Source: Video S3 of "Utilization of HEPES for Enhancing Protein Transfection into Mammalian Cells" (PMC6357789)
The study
The authors mix proteins (antibodies, recombinant proteins, peptides) with a pure solution of the buffering agent HEPES, add the mixture to cultured cells, and test whether and how the proteins get in.

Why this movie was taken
It is part of the live-cell work on how the added protein behaves, done without fixation. The cells are human 786-O renal adenocarcinoma cells, chosen for their relatively large size. Alexa Fluor 488 anti-mouse IgG antibody was mixed with 30 mM HEPES for 15 min, added to cells in Opti-MEM and left for 24 h; cells were washed before imaging. Green is the antibody; no other marker is shown, so cell outlines and nuclei are not labelled. Single panel, confocal, 20× objective. Images were taken every 10 s; the exact time span of this file is not stated, and no clock or scale bar is visible. White arrows were added by the authors to mark antibody puncta to follow.

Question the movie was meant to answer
How do the green antibody signals behave over time in a live cell, in position, shape and number?

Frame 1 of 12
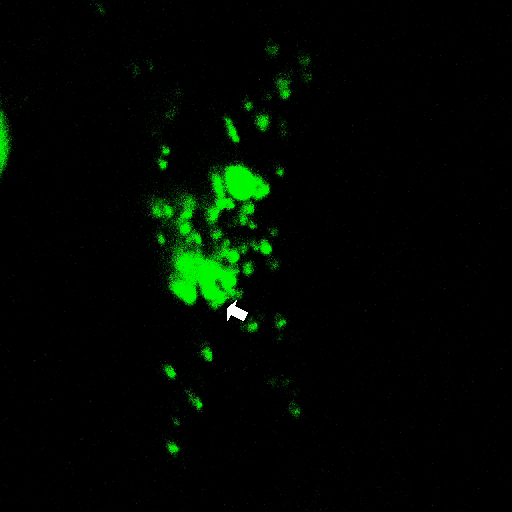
A 786-O cell has had 24 h to handle an antibody it should have no target for, since anti-mouse IgG finds no mouse protein in a human cell. At about 150 kDa, IgG cannot diffuse across the plasma membrane. In other cells such cargo usually enters by endocytosis, then passes through early and late endosomes towards lysosomes. Those compartments ride microtubules on dynein and kinesin, and they fuse and divide. The experiment asks whether antibody carried in with HEPES behaves like this, or sits as inert aggregates, or spreads through the cytosol.

At this moment the antibody is concentrated in discrete bodies: a few large, intense masses close together, many small puncta among them, and sparser ones further out. This fits vesicles gathering near the cell centre with others towards the periphery, though without a membrane or nuclear marker that layout is a guess, and antibody clumps stuck to the surface remain possible. The dark space between puncta shows little detectable free antibody in the cytosol. The masses are saturated, so each could be one swollen compartment or several packed together. The arrow marks the ragged lower edge of one mass, where a small, dimmer projection lies. A single frame cannot show whether it is joining, leaving or merely adjacent.

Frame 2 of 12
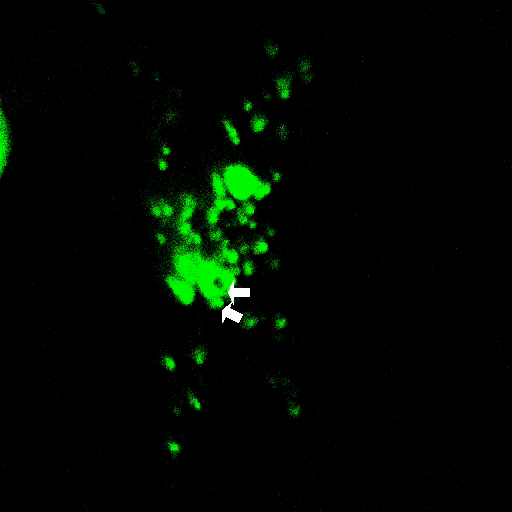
The antibody-bearing bodies move independently, as separate compartments inside a living cell would. Below the cluster, one punctum has shifted sideways and its neighbour about a body length towards the cluster, while others nearby barely moved, so drift of the whole cell or stage cannot explain it. Short steps like these could come from motors on microtubules or from passive jostling, and two frames cannot separate them. Antibody clumps fixed to a still surface now look less likely, but mobile surface clumps remain possible.

The large mass is also remodelling: its lower tip has become a more distinct lobe, and its ragged gap is now a rounder, enclosed dark pocket. This may be compartments repacking around an unlabelled space, or a vacuole with antibody at its rim. The lower arrow seems to follow this lobe rather than the dim projection I described earlier. That projection is no longer distinct; it may have merged, left focus or be covered by the new arrow, so fusion is not shown.

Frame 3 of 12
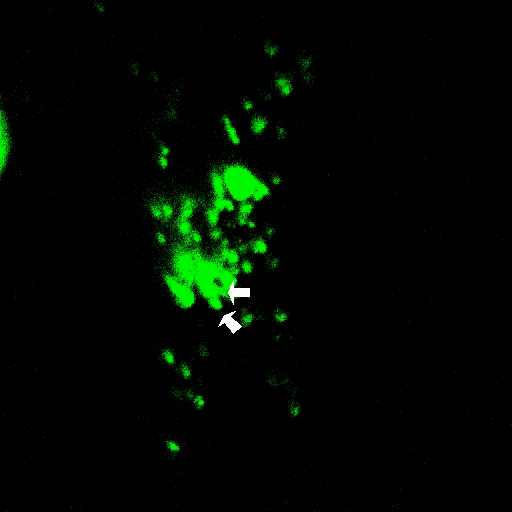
The lobe at the lower tip of the large mass is now drawing out: it has narrowed into a short finger, with a notch separating it from the mass beside it, and the authors' arrow has moved outward as if to track it. Its base remains connected at this resolution. A kinesin or dynein pulling on a compartment's membrane could stretch it like this, but a separate vesicle sliding out from behind the mass would look the same, so this is not yet fission. The neighbouring mass has also lengthened, while the dark pocket persists, slightly squeezed, which suggests a real unlabelled space rather than flicker.

Among the sparse bodies below, the one that stepped a body length towards the cluster has advanced again, by about half a body length, so its movement is directed rather than random so far. The punctum beside it has dimmed greatly at its old place, and one of similar brightness has appeared roughly two body lengths further from the cluster. This could be one vesicle running outward, or one body leaving the focal plane as another enters; the sampling is too coarse to link them. The antibody otherwise remains confined to discrete bodies, with no visible release into the cytosol.

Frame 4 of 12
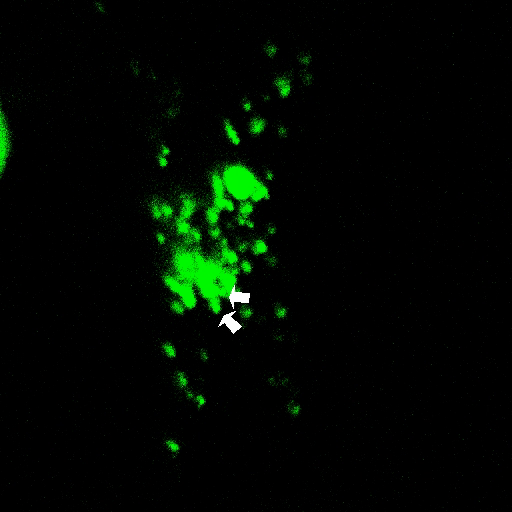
The antibody-bearing compartments are still reshaping. The finger at the lower tip of the large mass has become longer and thinner but has not detached, so the stretching continues, as expected of a membrane under motor pull or a vesicle sliding out.

The neighbouring mass changed more. Its swollen lower end has slimmed, and a separate, dimmer round body now sits beside it. The compartment may have divided and shared out its antibody, but two overlapping vesicles sliding apart, or one rising into focus, would look similar. The dark pocket is partly filled with signal, so the unlabelled space is closing or being covered from above or below.

Of the sparse bodies below, three moved towards the cluster while one between them moved away and others hardly shifted. The shared step could reflect local cytoplasmic movement, but the opposing one argues for independent transport, probably along microtubules. The spaces between bodies remain dark, with no visible cytosolic release.

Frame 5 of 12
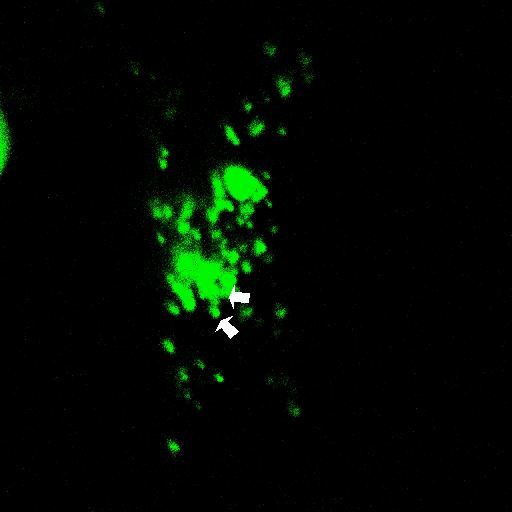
The antibody-bearing finger is now necking. Its tip has rounded into a compact, intense bead, joined to the large mass by a thinner, dimmer bridge. This is the shape expected if a membrane tubule is being pulled outward and narrowed before fission, and it strengthens the stretching reading. A separate vesicle moving out from the mass, with blur filling the gap, remains possible, and the bridge is not yet broken.

The round body beside the neighbouring mass is brighter and more clearly separated, so it is probably a distinct compartment, though its origin is still unproven. The dark pocket is clear again after its partial filling, so that filling was not steady closure; something may have passed over it, or its walls may have moved.

Among the sparse bodies, the brightest punctum has gone from its place, and a similar one lies about three body lengths away, nearer the cluster. If they are the same body, its neighbours' much smaller, differently directed shifts favour motor-driven transport over whole-cell drift, but a body entering focus could mimic this jump. There is still no visible cytosolic release.

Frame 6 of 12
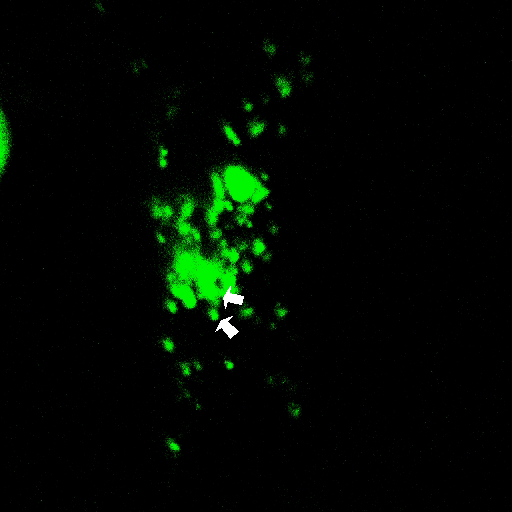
The antibody-filled finger is now close to separating. Its bead has moved slightly further from the large mass, and the bridge between them has dimmed to roughly half the bead's displayed brightness. A tubule thinning towards fission would look like this, but the residual signal could be a last membrane connection or blur between two separate vesicles, so scission is still unproven.

The neighbouring compartment has shortened and thickened instead of stretching further, and a dark cleft now separates part of it from the large mass. An elastic membrane would recoil this way after a pull is released, though rotation or repacking would also fit. The enclosed pocket stays open, as clear as in the previous frame.

Below, the bright punctum, if the same body, has travelled about two body lengths towards the cluster, while its neighbours made smaller, differently directed shifts. This supports motor transport, probably by dynein if the cluster lies near the cell centre. No antibody is visible in the spaces between bodies.

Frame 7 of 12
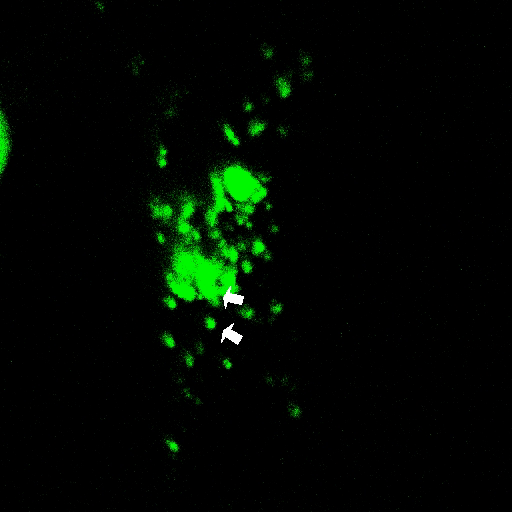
The antibody-filled bead has now separated from the large mass: it is a compact, round body with a clear dark gap behind it, while the mass keeps only a short, blunt stub. After the earlier stretching, necking and fading of the bridge, this sequence is best explained by fission of a tubule, with the bead carrying off part of the antibody and the remnant drawing back into the parent. A connection too thin to detect, or a separate vesicle that had been sliding out from under the mass, cannot be excluded.

The bead moved away from the cluster while several sparse bodies below and beside it stepped towards it, so drift cannot explain its departure; it was probably pulled by a motor. The bright punctum that travelled earlier has nearly paused, as stop-and-go transport would produce.

The neighbouring compartment has swung up against the large mass and mostly closed the cleft, which favours rotation and repacking over simple recoil. The gap behind the bead stays dark, with no visible antibody leak.

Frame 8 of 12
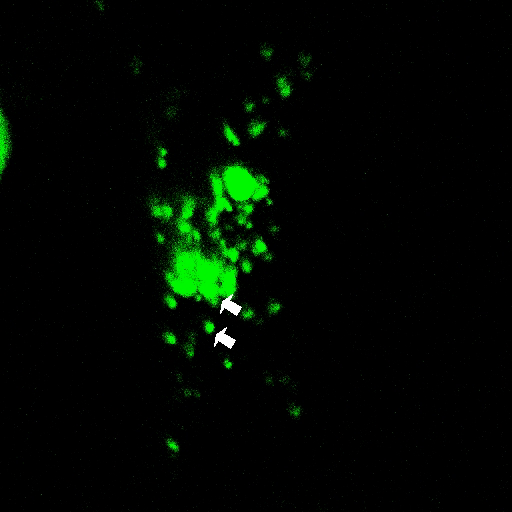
The bead and its apparent parent are now behaving as two separate bodies, which strengthens the fission reading. The bead stays compact and bright as it moves slightly further from the large mass, with the gap behind it still dark. It has not snapped back, as a bead on a taut, undetected tether might. The blunt stub persists at about the same size, so the remnant shows no further retraction.

Transport continues in the opposite direction too. Two dim bodies below the bead have moved towards the cluster, roughly a body length, and now nearly line up, while the bright punctum beside them hardly shifted. Opposing motion so close together suggests motors on microtubules, probably kinesin and dynein, rather than bulk flow.

Within the mass, the neighbouring compartment has rounded up and its upper boundary is harder to see. It may be packing tightly or fusing, but saturation hides any membrane between them. The small dark pocket is partly filled again, as it was three frames before it last stood wide open, so its opening keeps changing. No cytosolic release is visible.

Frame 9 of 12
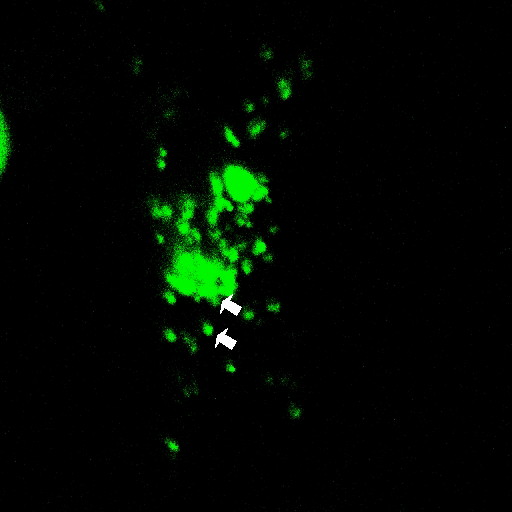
The large antibody-filled mass is packing closer together while the freed bead stays independent. On its far flank from the authors' arrows, a dimmer body that sat against the mass is no longer separate, and the lobe there now ends in a bright point. The shallow cleft between this lobe and the centre has also filled. Compartments may be docking and fusing here, as late endosomes and lysosomes do in other cells, but overlap in a saturated region would look the same. The dark pocket persists and is slightly clearer.

The bead has edged further from its apparent parent and remains compact, so there is no sign of recapture. The bright punctum that earlier travelled towards the cluster has now stepped back, by about half a body length, while two bodies to its side moved towards the cluster. A reversal like this fits opposing motors on one cargo, though jostling could produce so small a step. The dim pair has tilted together, perhaps as one elongated or tethered compartment. The cytosol remains dark.

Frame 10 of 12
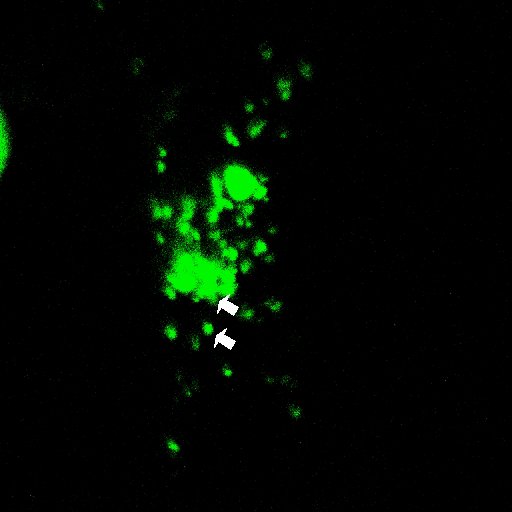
The freed antibody-bearing bead has stalled without rejoining its apparent parent. It stays compact across a dark gap, and its slight shift is no larger than jitter, so whatever pulled it outward has probably paused or let go. Nearby, the bright punctum has taken a second step away from the cluster. Two outward steps in a row make a switch to outward transport, probably by kinesin, more likely than jostling. A body on the bead's other side crept towards the cluster.

On the far flank of the large mass, a small body that was separated by a thin dark gap now touches the lobe, as in docking before fusion, though overlap is possible. The lobe has rounded, with a dimmer shoulder replacing its bright point, so the fusion I suggested there earlier looks less secure; repacking fits as well.

The dim pair is now one shorter body, through merging, rotation or loss of one from focus. The cytosol remains dark.

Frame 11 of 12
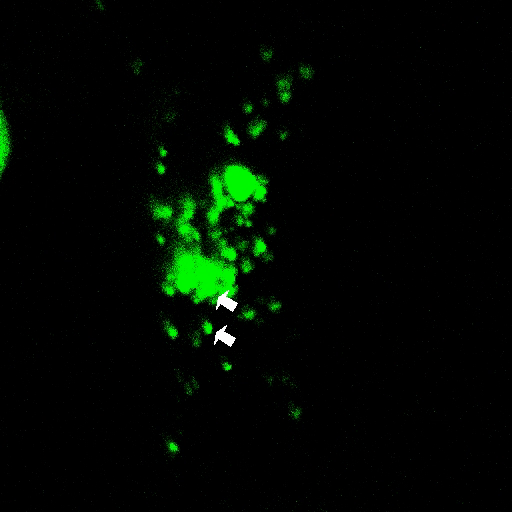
The antibody-bearing compartments keep moving and changing shape, but the large mass is loosening rather than fusing on its far flank. There the lobe has drawn in, and a dim cleft separates it from the small body that touched it, which is still distinct. So the docking I suggested has not led to fusion; brief contact or overlap fits better. The dark pocket is dimmer-edged and partly filled, as it has been before.

The bead remains separate and has hardly moved. The bright punctum that had taken two steps outward has turned back, moving more than half a body length towards the cluster. Its outward run therefore did not last, which weakens the case for a settled switch to kinesin; frequent reversals fit opposing motors on one cargo, though jostling could still contribute.

A different body, on the bead's other side, had been advancing towards the cluster in ever shorter steps. It has now nearly stopped and has stretched, with a faint tail on its cluster side. A pull on one end could draw out its membrane like this, but a second, dim vesicle behind it would look the same. The spaces between bodies stay dark.

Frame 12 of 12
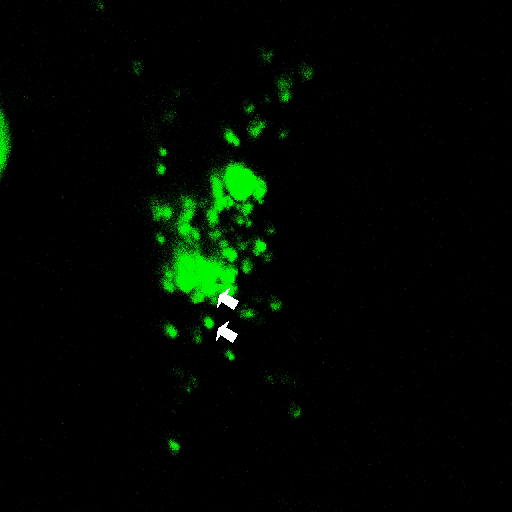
The freed antibody-bearing bead has reversed and moved about half a body length back towards its apparent parent, still across a dark gap. Bidirectional motor transport would do this; recoil on an undetected tether is possible, so fission remains likely but unproven. The bright punctum that turned back in the previous frame has run further towards the cluster, by more than a body length. Two inward steps, the second larger, suggest a directed run, probably on dynein. The tailed body on the bead's other side barely shifted, so whole-cell drift cannot explain it. That body has rounded up and lost most of its tail, as a stretched membrane relaxing would, though a dim vesicle behind it may have moved or left focus.

The large mass now bulges a rounded lobe from its lower edge, and its dark pocket is clearer again. At the other large mass, a small body that began clear of its flank and had come to lie against it can no longer be told from its edge. Fusion would do this, but so would overlap beneath a saturated signal.

Across the movie, the antibody moves, changes shape and apparently divides in discrete bodies, probably endosomes or lysosomes, with no visible cytosolic release. Without a membrane marker, their identity remains inferred.

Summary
At 24 h the 786-O cell holds antibody, or its fluorescent remains, in discrete bodies, probably endosomes or lysosomes reached by endocytosis. In other cells such compartments move both ways on microtubules by kinesin and dynein (PMC9452499), and endosomal tubules undergo fission (PMC5412567). Times here are approximate: at one image per 10 s, the 12 frames span about 110 s.

In frames 1–3 (0–20 s) a lobe of the large mass drew out into a finger. In frames 4–6 (30–50 s) it lengthened and necked into a bead on a dimming bridge, and by frame 7 (60 s) a dark gap separated the bead from the mass. This is best explained by fission, with the bead carrying cargo away. The bead moved slightly outward to frame 9 (80 s), stalled, and returned partway by frame 12 (110 s) without rejoining.

Nearby bodies moved independently. One advanced about four body lengths towards the cluster in steps that shortened to almost nothing by frame 12. A bright punctum moved inward, paused, stepped outward twice (frames 9–10), then ran inward again (frames 11–12). Dynein and kinesin probably drive this. The mass kept repacking, but an apparent docking in frame 10 came apart in frame 11. No antibody visibly spread into the cytosol.

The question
The movie answers this partly. Position clearly changes: bodies move independently and in both directions, with reversals (frames 7–12), while whole-field drift is negligible. Shape clearly changes too: the finger stretches, necks and rounds up (frames 3–7), and the mass remodels throughout. Number is less certain. Frames 4–7 show one signal apparently becoming two, and frames 8–12 show them staying apart. Another of the paper's movies shows this same cell from frame 3 onward and about 220 s beyond frame 12. There a bright body, most likely the same bead, ends further from the mass, although a dim tail lies between them for a time. That favours lasting separation, but a separate vesicle sliding out or an undetected tether remains possible. Fusion is not established here. Single-plane imaging, saturation and coarse sampling limit tracking. The behaviour argues against inert, fixed aggregates, but without a membrane marker it cannot identify the compartments. The dark level is set so that the spaces between bodies read the same as the area outside the cell, so dim cytosolic antibody could go undetected.

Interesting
1. The large mass contains a dark pocket that partly fills (frames 4, 8 and 11) and clears again each time (frames 1–12). It could be an antibody-poor vacuole or a gap between packed vesicles. I am confident it recurs, but not what it is. A LAMP1 or membrane marker with fast z-stacks at lower gain would tell.

2. Several sparse bodies beside and below the mass lie closer to it by frame 12, with much of the shift before frame 7, while more distant ones barely move. This could be dynein-driven gathering or local cytoplasmic contraction. I am moderately confident of the trend, less of individual identities. Faster tracking with a microtubule marker, then nocodazole or dynein inhibition, would separate these.

3. The other large mass keeps its main outline better than its neighbour, which remodels and apparently buds, though a small body comes to lie against its flank and is indistinct by frame 12. Nearby, a rod-shaped body shortens by roughly a quarter and thickens over the movie, as a tubule relaxing or turning out of the plane would. The large mass may be an overloaded lysosome, or a dense clump, possibly at the surface. The contrast in outline is moderate, saturation hides any internal change, and the cause is a guess. LysoTracker, surface quenching with trypan blue, and photobleaching to test internal mobility would help.

